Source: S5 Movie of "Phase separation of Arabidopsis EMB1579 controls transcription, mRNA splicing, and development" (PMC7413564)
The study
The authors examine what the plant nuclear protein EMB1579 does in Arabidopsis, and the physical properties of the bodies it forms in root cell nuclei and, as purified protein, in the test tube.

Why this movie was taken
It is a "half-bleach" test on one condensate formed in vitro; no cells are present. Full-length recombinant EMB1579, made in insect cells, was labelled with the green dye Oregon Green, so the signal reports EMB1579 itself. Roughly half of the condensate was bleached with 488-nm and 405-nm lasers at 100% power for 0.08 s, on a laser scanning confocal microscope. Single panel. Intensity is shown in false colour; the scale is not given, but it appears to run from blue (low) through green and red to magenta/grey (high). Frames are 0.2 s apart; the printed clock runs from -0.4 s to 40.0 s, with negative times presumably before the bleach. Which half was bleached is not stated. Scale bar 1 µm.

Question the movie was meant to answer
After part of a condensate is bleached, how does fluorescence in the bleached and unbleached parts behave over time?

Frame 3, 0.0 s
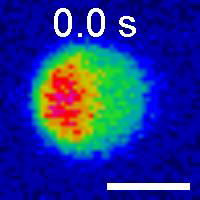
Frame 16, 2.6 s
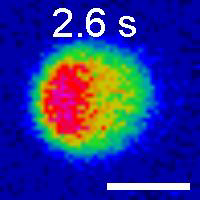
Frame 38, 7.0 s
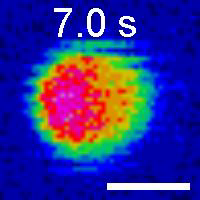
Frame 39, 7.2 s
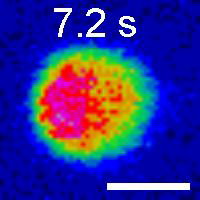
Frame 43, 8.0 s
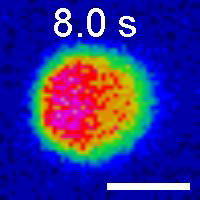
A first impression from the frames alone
The side-to-side difference fades more slowly than the total signal deficit, the reverse of what diffusion through the surface predicts. Seen, from my half-by-half estimates: the total deficit falls from about 50% to about 30% (7.0 s), 17% (17.4 s), 11% (22.6 s) and 9% (40.0 s). The difference between halves falls from about 36 points to 29, 22, 18 and 12. So about 18% of the deficit is left but about a third of the difference. Established: in a sphere that refills by Fickian exchange through its surface, the lopsided mode decays faster than the symmetric one, and interface-limited entry also lets the interior level first. If binding exchange is equally fast everywhere, the two decay together. Inference: neither simple EMB1579 exchange nor mixing gives this order. Recovery that depends on bleaching dose does: the lightly hit half regains nearly all its loss, probably mostly reversible dark Oregon Green, while the heavily hit half keeps permanently bleached or non-exchanging protein. Much of the curve could then be dye chemistry rather than protein mobility. Limits: levels come from false colour, and a slow global brightness gain would inflate the surviving difference; scaled to total brightness it is also about 18% of its initial value.

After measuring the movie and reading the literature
Half-bleached droplet brightens on both sides
In the one EMB1579 droplet filmed, both halves brightened after one half was bleached and the left-right difference faded more slowly than the total loss, which is not what simple liquid mixing predicts, but a dye effect, in-place protein exchange or a brightness rise of about 8% could each explain it.

The tests that would settle the cause were not available: no fixed droplet, no dose series, no reference droplet, and one half-bleached droplet in all (1 of 1). What follows describes that droplet.

If bright protein flows from one side of a liquid droplet to the other, the side-to-side difference should vanish before the total loss is made good. The paper reports such redistribution for EMB1579. I converted the false colour to intensity with the colour bar in Fig 2O and corrected a jolt at 7 s. The first reader's observation holds: at 30-40 s, 18% of the total deficit is left but 35% of the half-difference, a ratio of 1.98 [1.81-2.16]. It begins before the jolt and survives changes of midline, mask, gamma and alignment. Both halves brighten: left from 0.70-0.74 to 0.98, right to 0.88.

Six simulated settings of diffusion with surface exchange lose the difference first. Five of them also show no dip in the unbleached half, so the missing dip says little here. More informative is that strips across the bleached half share one relative curve, and the rim does not recover ahead of the core, though I did not model optical blur. This suggests recovery in place, by dark dye returning or by exchange on a slow network; these cannot be told apart. Redistribution as the main source is unlikely because the total itself climbs from 0.57 to 0.93 (20-px core).

Several measurements cut the other way. The left strips recover relatively faster than the right and end slightly above their starting level. A small fast component in the first second allows some mixing. The inversion equals a uniform offset of about 8%, and a brightness rise of that size removes it. Background readings are mixed: some regions rise, others do not. The offset levels off instead of drifting steadily, which counts against simple drift without excluding it. The first reader's dose explanation predicts upward curvature; none is measured, within a wide error. I found no paper passage showing seconds-scale dark recovery of Oregon Green.

The kymograph in Fig 2O already shows the unbleached half brightening, unremarked in the text passages read. The nearest paper I opened, PMC9758202, made the two-half comparison standard and notes offsets from immobile protein. What remains new is a one-droplet case in which the difference outlasts the deficit. A fixed-droplet half-bleach with the same pulse would separate dye from protein.

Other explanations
1) Paper's reading, rapid redistribution from the unbleached half as the main source: total rises from 0.57 to 0.93 and the left half rises too, which redistribution alone cannot do. About 5%. The missing dip alone is weak evidence: five of my six simulated settings with real diffusion plus exchange also showed none.
2) Fast mixing with surface-limited exchange: difference would be 0.08 when 65% of deficit remains, and a dip appears. Under 5%.
3) Diffusion-limited refill through the surface: rim should lead and the difference should fade first; neither seen. Blur in a 1.4 um droplet could mask part of a rim effect. About 7%.
4) Dose-dependent permanent bleaching: about 20%; see above.
5) Gain or focus rise of about 8%, as the cause of the inversion only: about 40%. For: it collapses the inversion; one background region ends above pre-bleach (1.92 to 2.00) and so does the left ring (2.00 to 2.06). Against: right rings end slightly below (2.00 to 1.97; 2.40 to 2.34); the offset saturates by about 20 s and is visible by 1-5 s. Noise-to-mean ratio inconclusive.
6) Two populations, fast-mixing plus near-static (gel in Fig 2J has two bands): 15%. Could invert the order if the fast part is mixed before the first frame; in the 4 mixtures simulated it did not.
7) Colour decoding, drift, midline: tested, do not remove it. Under 5%.
Probabilities overlap because recovery and inversion may have different causes.

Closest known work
Nearest, opened: PMC9758202 (MOCHA-FRAP, 2022). Same: two-half analysis of a half-bleached condensate; a dip above 10% in the non-bleached half marks preferential internal mixing; an immobile fraction leaves an offset between halves. Differs: the passages read do not describe a half-difference that outlasts the deficit, nor EMB1579; reliable radii go down to about 1 um, and this droplet is about 0.7 um. What is left as new is only this comparison of decay orders and the flat core-to-rim recovery in one EMB1579 droplet.
PMC13645380 (opened): network binding and interface limits on exchange; full FRAP with spherical symmetry; gradients mark diffusion-limited recovery.
PMC8580480 (opened): diffusion with measured boundary intensity, fully bleached droplets.
PMC4169462 (opened): reversible photoswitching of GFP tags gives false FRAP mobility; its TMR-Halo dye decayed in one phase, which speaks against assuming every organic dye does this.
PMC6260607 (opened): rhodamine-type dyes photoswitch with reducing agents; no Oregon Green passage found.
PMC7570907 (opened): Oregon Green photophysics; no seconds-scale dark-state recovery in the passages read, so that mechanism has no direct support here.
PMC3318116: attempted, not in the open collection.

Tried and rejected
Midline, mask radius, gamma, x and y shifts: inversion survives. Linear gain: +8% removes it. Noise-to-mean ratio as gain meter: inconclusive, edge motion contaminates it. Rim-versus-core test for surface refill: rim slightly lags. Lopsided-surface simulations: do not invert the order. Four two-population simulations: no inversion. Curvature test for dose dependence: zero within a wide interval. A single shared rate for all strips is only approximate: separate fits differ beyond their errors. Far-left edge strip's 6% overshoot discarded as probably a sub-pixel edge shift. The missing dip was dropped as strong evidence because simulated diffusive exchange also lacked it.

